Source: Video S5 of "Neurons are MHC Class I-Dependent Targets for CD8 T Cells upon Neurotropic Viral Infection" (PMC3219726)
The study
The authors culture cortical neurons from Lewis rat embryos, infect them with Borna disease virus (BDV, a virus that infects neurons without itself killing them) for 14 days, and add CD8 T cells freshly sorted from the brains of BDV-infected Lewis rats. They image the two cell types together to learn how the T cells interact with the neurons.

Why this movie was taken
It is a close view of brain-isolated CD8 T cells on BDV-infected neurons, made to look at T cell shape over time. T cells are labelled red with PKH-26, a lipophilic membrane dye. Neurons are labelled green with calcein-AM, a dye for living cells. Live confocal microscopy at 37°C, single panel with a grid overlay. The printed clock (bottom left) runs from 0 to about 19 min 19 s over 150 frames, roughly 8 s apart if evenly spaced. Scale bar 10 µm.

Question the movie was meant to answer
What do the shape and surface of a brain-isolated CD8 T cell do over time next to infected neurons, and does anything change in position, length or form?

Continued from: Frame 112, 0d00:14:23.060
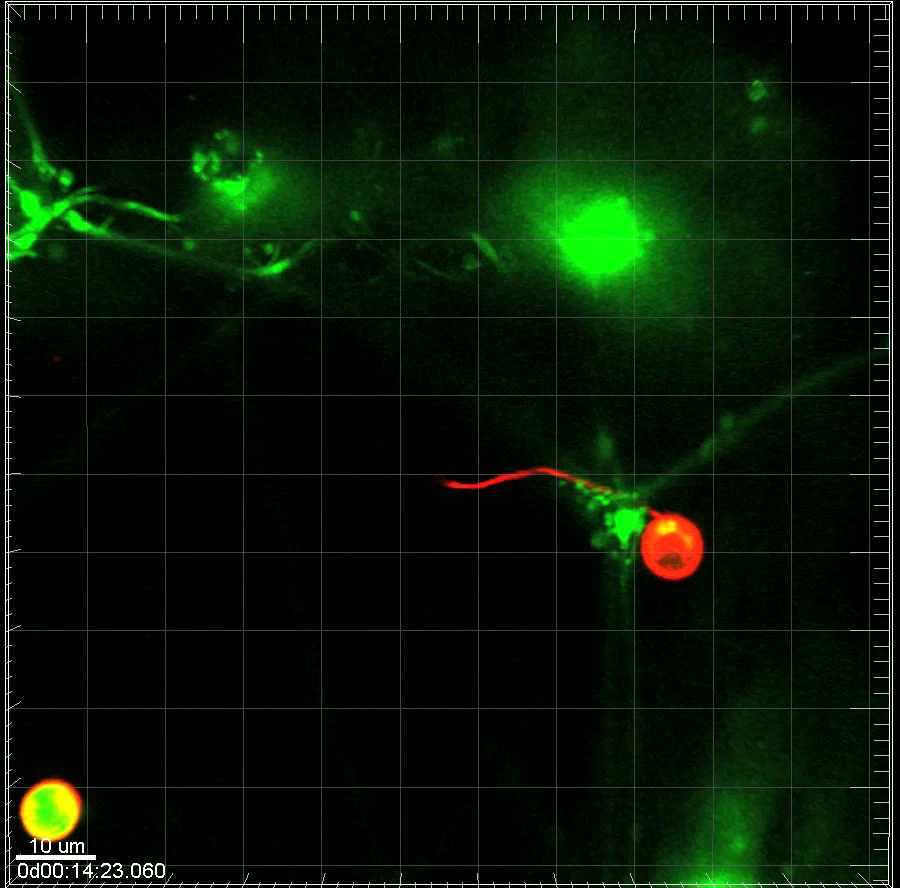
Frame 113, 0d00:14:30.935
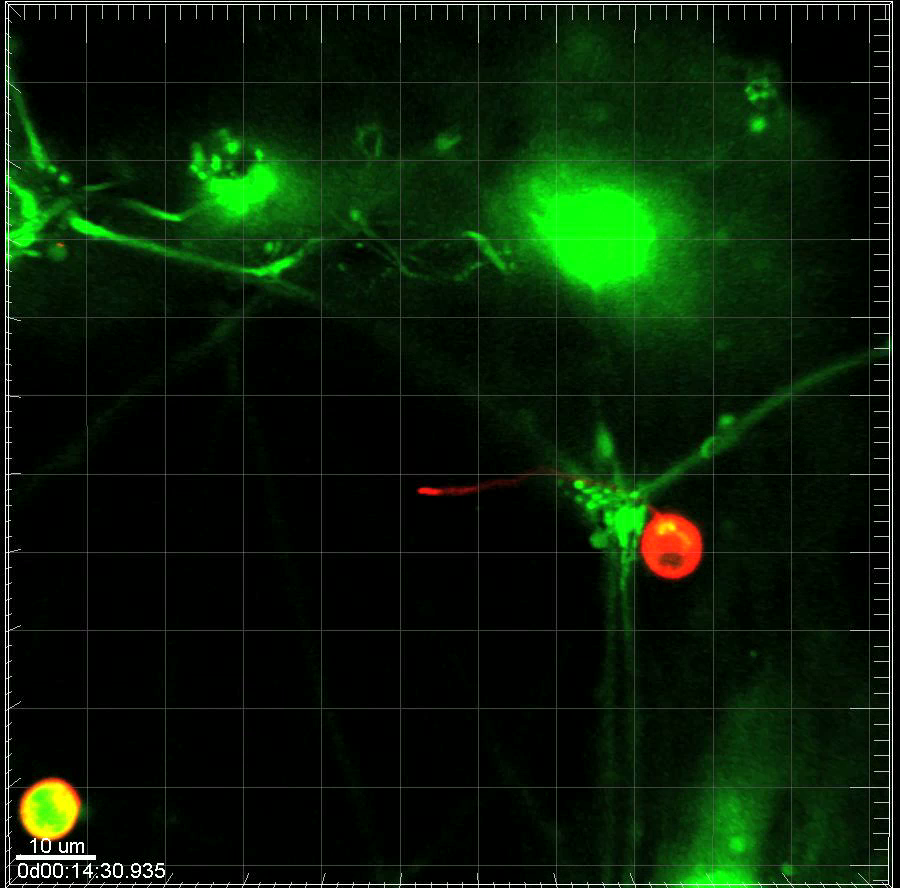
The T cell's process now shows its true end: the outermost few micrometres lie close to the depth of the neurites, while the rest of the shaft arches away from it. As neurites and somata sharpen across the field, the focal plane moves further toward them, the shaft dims, and a blunt, bright tip appears about 3 µm beyond the previously visible end. That gain in 8 s is most likely unmasking, not growth, and the last apparent shortening was probably tilt as well. The tip still reaches only about 30 µm, against roughly 34 µm when last sharp, so slow shortening remains plausible but modest, because slope in depth hides length.

The area around the outer process, which I described as having little neuronal signal, contains faint neurites nearby, so the tip could meet neuronal membrane, though no contact is visible. The beaded calcein clumps sharpen while the shaft beside them dims, supporting a depth separation there. The T cell body stays round, and the neurons retain calcein.

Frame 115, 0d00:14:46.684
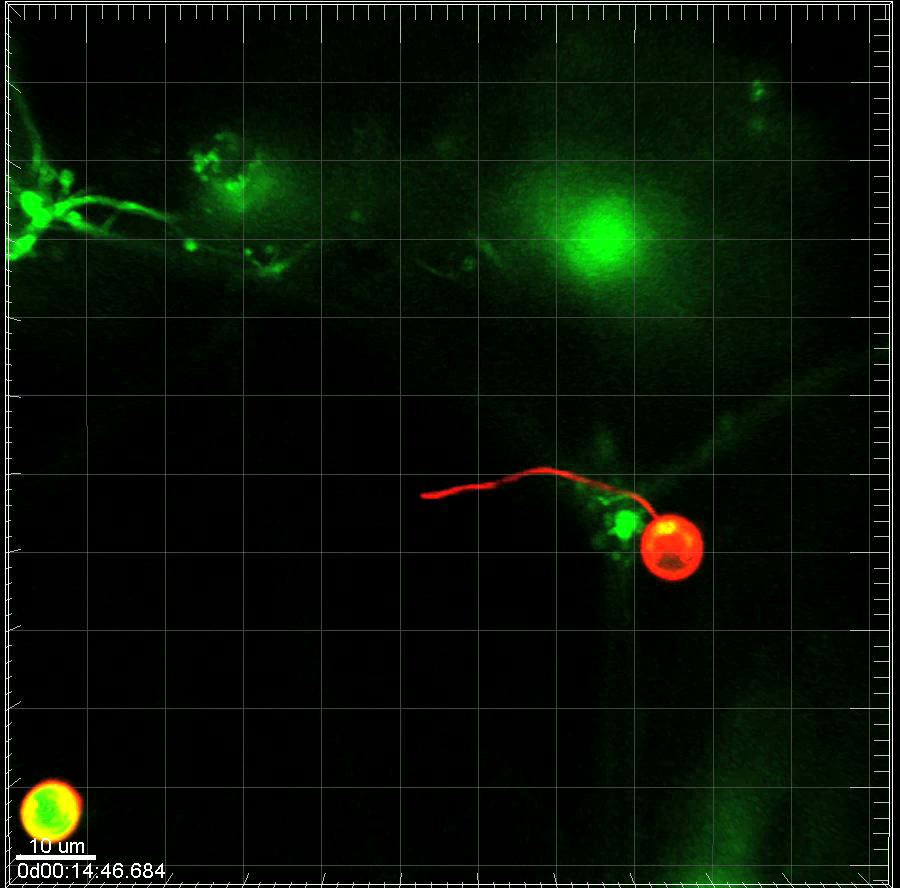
The T cell's process has shortened for real: it now lies in focus as one unbroken strand from body to tip, yet measures only about 32 µm along its curve, against about 54 µm at the start. With so little of it hidden in depth, tilt cannot easily explain the loss, and the value falls on the same slow decline, about 1.6 µm/min, as earlier in-focus views. Cytoskeletal shrinkage or membrane tension could each cause it. Over these 16 s the tip shifts less than 1 µm, so the shortening is not visible at this timescale.

The shaft sharpens just as distant neurites and somata dim together, so the focal plane has moved away from the neurites; lysis would not strike all of them at once. Most of the process therefore lies off the neurite layer, and the still-sharp tip weakens my placing of it near the neurites, unless it lifted. One calcein-positive clump stays bright beside the base, where contact remains most plausible. The body stays round and in place.

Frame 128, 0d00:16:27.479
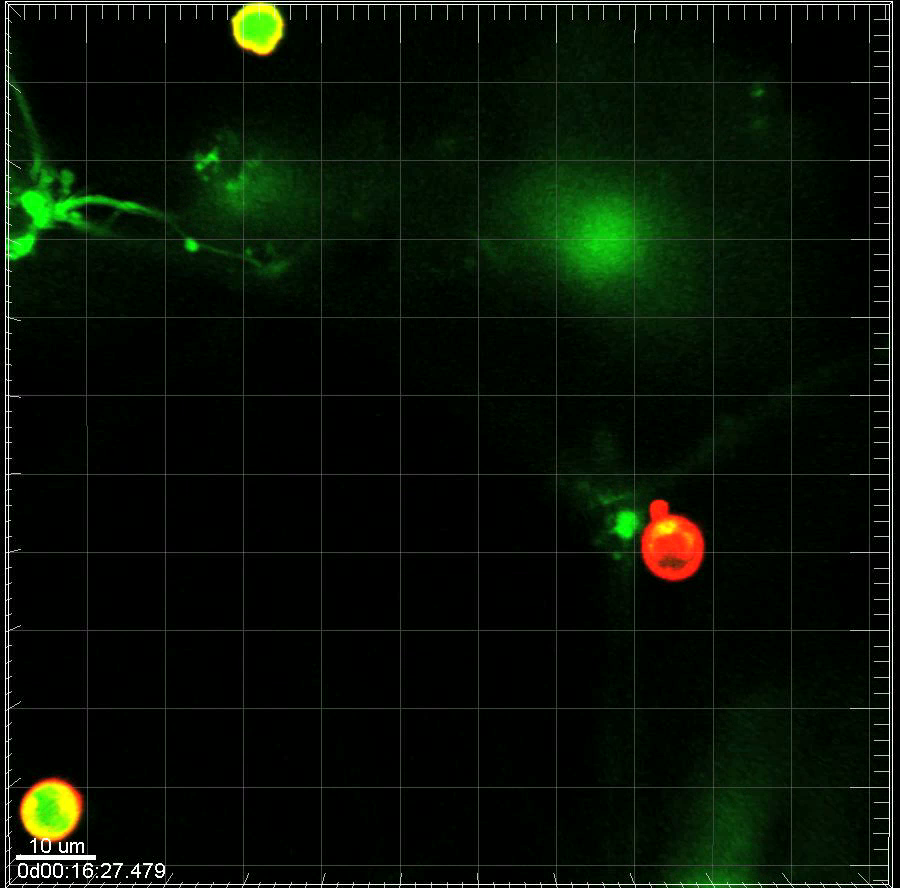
The T cell's process collapses into its body, ending the slow shortening with a sudden fast phase. At 15:42 an unbroken strand still measures about 30 µm; at 15:50, one image later, only some 14 µm remains, tipped by a bulb 3 to 4 µm wide, so about 16 µm is lost within 8 s, at least 2 µm/s. It slows to a pause near 8 µm by 15:58, folds over the calcein-positive clump at 16:12, and by 16:20 is only a knob 2 to 3 µm across at its base. Failure of the internal cytoskeleton or of a hidden attachment would let membrane tension reel in the tube and gather spare membrane in the bulb. Earlier out-of-focus dips faded gradually without a bulb, so tilting is less likely, though an upended process or a severed outer piece cannot be fully excluded.

The T cell's own calcein does not step down during the collapse, so its plasma membrane probably stays sealed. The clump keeps its calcein too, although the bulb crosses it.

A third, round T cell enters only at 16:05, after the collapse has begun, and travels at about 1.2 µm/s in the direction the process had pointed. That is faster than T cells normally crawl, so the current seen earlier is probably carrying it.

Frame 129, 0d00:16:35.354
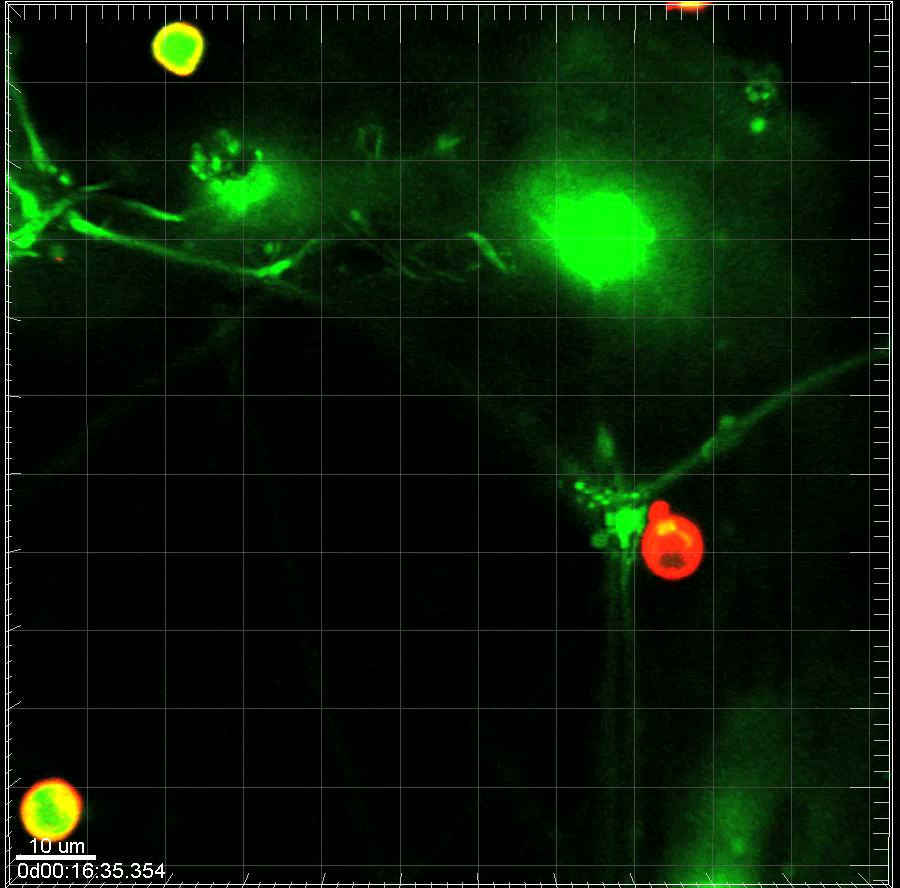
The T cell keeps its collapsed form: the knob at its base stays about 2 to 3 µm across, and no process regrows. The focal plane has returned to the neurite layer, where neurites and somata sharpen together, yet no PKH-labelled strand or detached outer piece appears among them. This favours true retraction over a process hidden at that depth, although an upright process or a fragment washed away remains possible.

The T cell now proves to sit at a junction where several neurites meet, with its knob within about 1 µm of the calcein-positive clump and the neurite leaving it. The shared layer makes contact plausible, but not certain.

The third T cell travels about 10 µm in 8 s, still round, and a fourth appears at the edge of the field, supporting transport by fluid. The first two T cells hold their places meanwhile, so they are probably adherent. The neurons retain calcein, with no sign of lysis.

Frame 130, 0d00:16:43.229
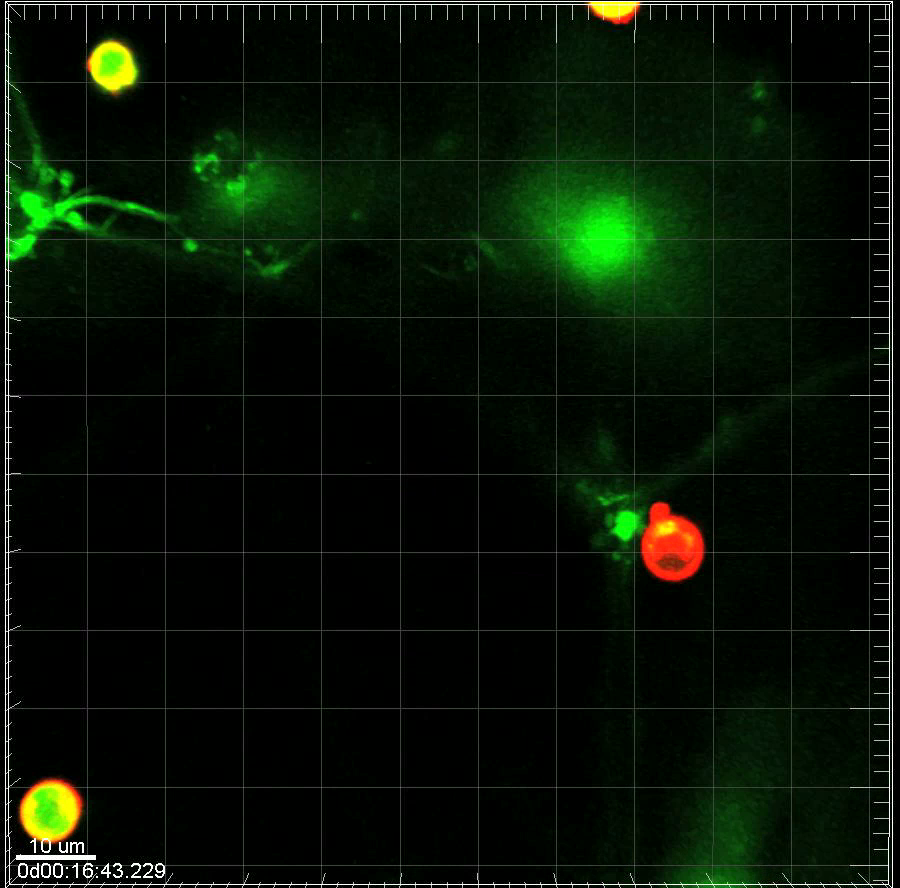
The T cell stays collapsed and attached while the medium carries other T cells past it. Its knob keeps the same size and place at the base, so after the fast collapse neither regrowth nor further absorption of the remnant shows over these 8 s. The focal plane has moved off the neurite layer, dimming neurites and the large soma together, yet no PKH-labelled strand appears at this depth either. With two depths now searched, true retraction gains support over a process hidden at another level, though loss of a fragment remains possible.

The third and fourth T cells, both round, each move about 9 µm in the same general direction, as cells drifting in a shared current would. The first two do not move, so adhesion probably holds them. The calcein-positive clump stays bright beside the knob while its neurites fade, so it probably rises to the T cell's level, where contact remains plausible but unproven.

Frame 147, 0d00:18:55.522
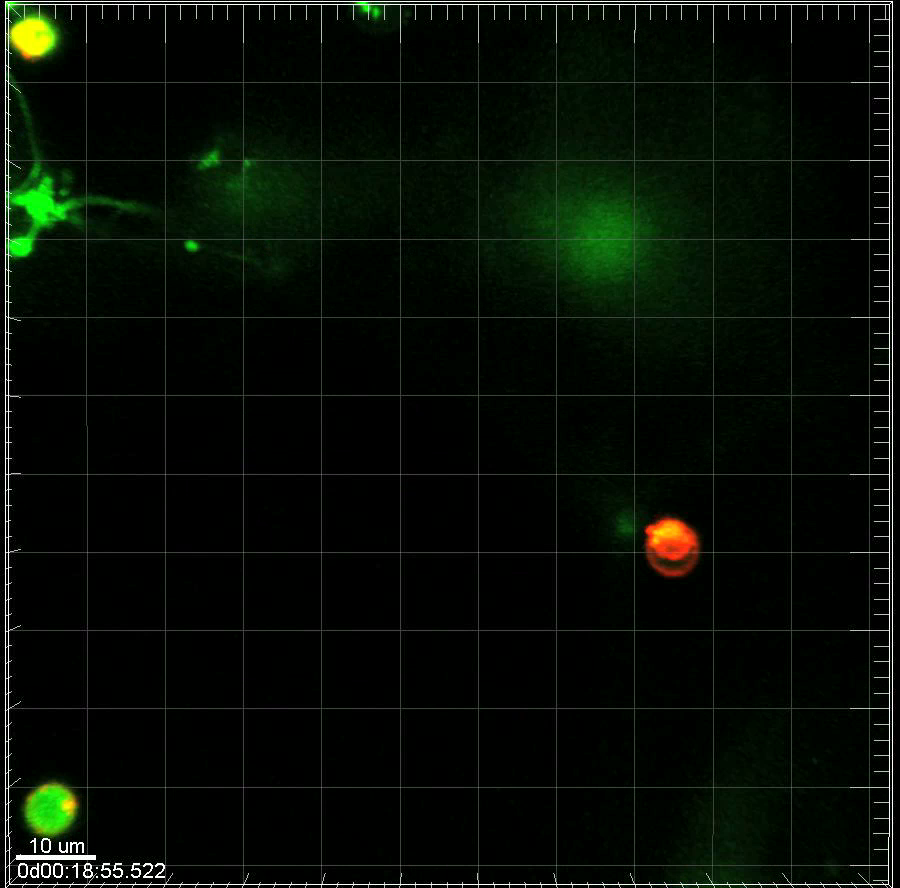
The T cell keeps its retracted form: it stays anchored, and its knob holds its place until at least 18:40, almost three minutes after the collapse, with no regrowth. The loss is therefore lasting on this timescale. From 16:51, and again from 18:40, PKH signal drops stepwise in this and the second T cell together, while calcein does not. That is most likely an imaging change; it makes very faint strands harder to exclude, but it lets the cell's interior show as a PKH-positive crescent around a dark region, probably internalised membrane around the nucleus.

At 18:55 the knob is gone from view, but the body's cross-section shrinks and neurons dim across the field, so the focal plane has probably moved toward the top of the cell. Absorption of the knob cannot be confirmed. Knob and calcein-positive clump fade together, suggesting similar depth and keeping contact plausible. That general dimming resembles a briefer one that reversed, and is not evidence of lysis.

The fourth T cell travels at about 1.3 µm/s, then slows beside the neurite cluster to roughly 0.1 to 0.2 µm/s, its short bulge changing direction as if rolling. The third slows there while the fourth is still fast, so a uniform current is too simple: weaker local flow, transient adhesion or crawling could contribute.

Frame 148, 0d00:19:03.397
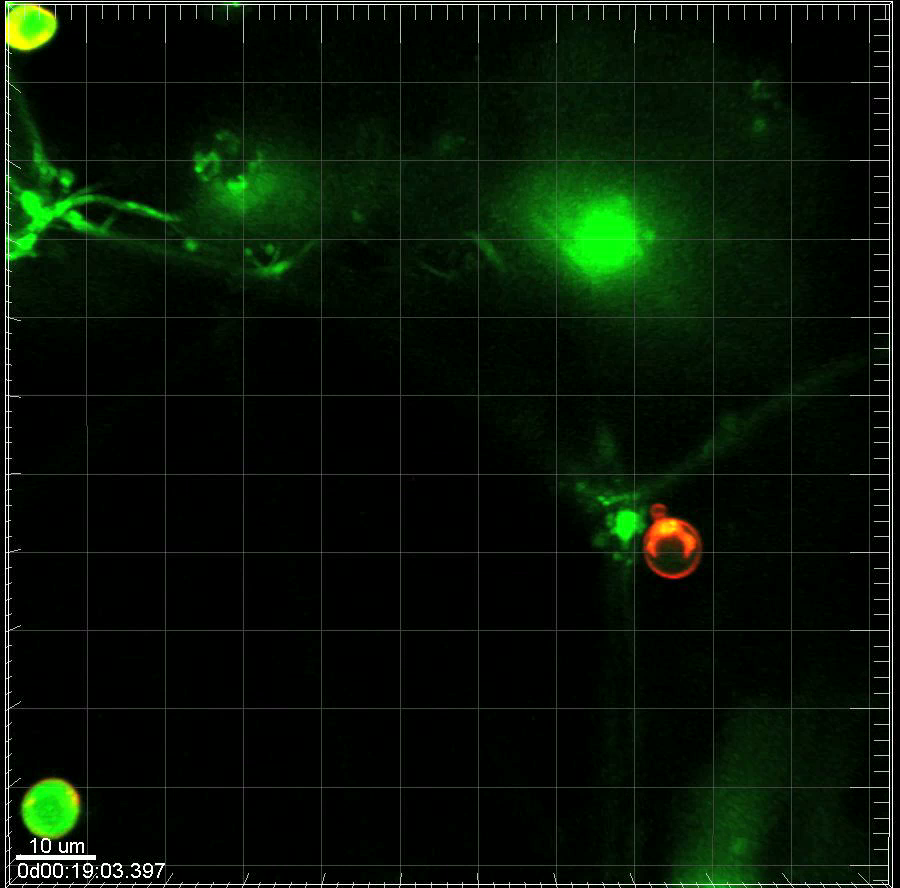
The T cell never fully absorbed the remnant of its process: as the focal plane returns to the neurite layer, the knob is back at its base, still about 2 µm across. It shows as a PKH-labelled ring around a darker centre, so it is probably a small bleb-like bulb of membrane on a narrow neck, as expected where spare membrane gathers after a tube collapses. Stronger PKH signal hid this centre before, so the ring does not show that the bulb has just hollowed out. No strand has regrown from it.

Inside the membrane rim, the PKH-positive crescent still wraps the dark region that is probably the nucleus. Its bulk lies on the knob's side, which might reflect polarised organelles, but one section cannot show this.

The somata and neurites regain calcein together, confirming that the dimming was focal, not lysis. PKH does not recover with them in either T cell, so its fall again looks like an imaging change rather than membrane loss. The calcein-positive clump sharpens within about 1 to 1.5 µm of the knob, without proven contact. The T cell near the distant neurite cluster shifts only about 1 µm, remaining slow.

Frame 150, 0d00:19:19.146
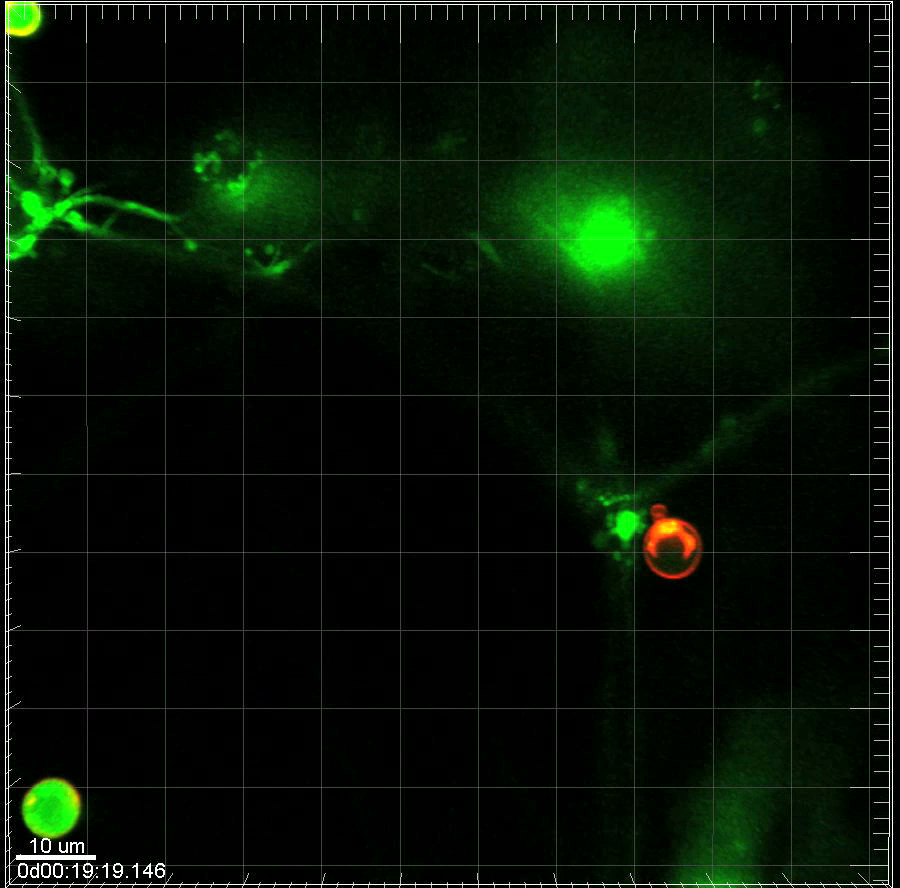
The T cell ends the movie in a stable, retracted state. Over these 16 s its knob stays about 2 µm across on the same side, and no strand regrows. The PKH-positive crescent inside also keeps its orientation, so the body neither slides nor visibly rotates, as expected if it is held by adhesion, probably near the neurite junction. The narrow gap to the calcein-positive clump persists, and contact remains unproven.

The T cell near the distant neurite cluster moves about 2 µm out of the field, or 0.1 to 0.15 µm/s. T cells can crawl at that speed, but its rounding outline and lack of a leading edge leave slow drift or rolling equally possible.

Across the movie, one T cell carried a flexible process of about 54 µm that shortened slowly and steadily, then most likely collapsed, while its body stayed round and in place. This T cell has dimmed in calcein about as much as the weaker neuronal structures, without a step, so gradual bleaching could account for it. The neighbouring neurons still hold calcein, so no lysis is seen within 19 min; later or sublethal effects remain untested.

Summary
CD8 T cells normally survey targets through membrane contact. Here, one brain-isolated T cell sits rounded and stationary beside a junction of BDV-infected neurites, carrying a PKH-labelled membrane process about 54 µm long at the start. The process is flexible: it waves, pitches through depth and sweeps sideways, by about 14 µm in the first minute and 11 µm at about 5–7 min. Its far end looks free, so it is probably not a taut tether. Throughout, it shortens steadily at about 1.6 µm/min: in focus it measures 47 µm at 4 min, 42 µm at 8 min, 32 µm at 14:46 and 30 µm at 15:42. Within the next 8 s it drops to about 14 µm with a bulb at its tip, and by 16:20 only a 2–3 µm knob remains. This suggests failed internal or adhesive support followed by tension-driven recoil. No strand regrows by 19:19. Neurons retain calcein; their shared brightness changes fit focus shifts and slow bleaching.

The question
The T cell body stays round and moves less than about 1 µm, while its single long process changes position, form and length. The movie answers the descriptive question clearly: 0:00 shows the full process, 4:48 a shorter and shifted one, 14:23 a shorter, S-shaped one, and 16:35 and 19:19 only the knob. Single-frame lengths are less certain because the process leaves the focal plane, but the trend is steady. The movie answers only partly why this happens. It does not show the process forming, cannot separate active searching from passive sway, and does not prove contact with neurons. A companion movie shows another such T cell with long, swaying processes, so this cell is not unique, but neither movie shows that infection or antigen is required. Nineteen minutes may also be too short to see neuronal harm: in another companion movie of T cells on infected neurons, calcein beading appears only after roughly half an hour.

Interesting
1. The process shortens at a steady pace for over 15 min, then loses about 16 µm in 8 s, leaving a bulb. Slow shrinkage and final collapse may be separate failures of support, with membrane tension reeling in the tube. Moderately sure; severing is not excluded. Test with fast volumetric imaging of labelled actin and tubulin, plus latrunculin or nocodazole.

2. The T cell's calcein starts well below that of the second T cell and falls to about a quarter, but weaker neuronal structures fade similarly, and there is no step at the collapse. Bleaching could explain the fall, and its membrane probably stays sealed; why its loading differs is unknown. Test with a viability dye and calcium imaging.

3. The process lies along a current. Well before the collapse, at 11:33–11:55, a PKH-positive particle passes along it at 2–5 µm/s, and later T cells drift the same way at about 1.2 µm/s. In the companion movie, the processes also point the way a round cell drifts. Flow may therefore stretch and sway them. Neutrophils under flow draw out tethers, though only up to about 20 µm long, and even long ones can retract with time (PMC8230032). That flow shapes these processes is a guess. Test with tracer beads, stopped or reversed flow, and infected, uninfected and MHC class I-blocked cultures.

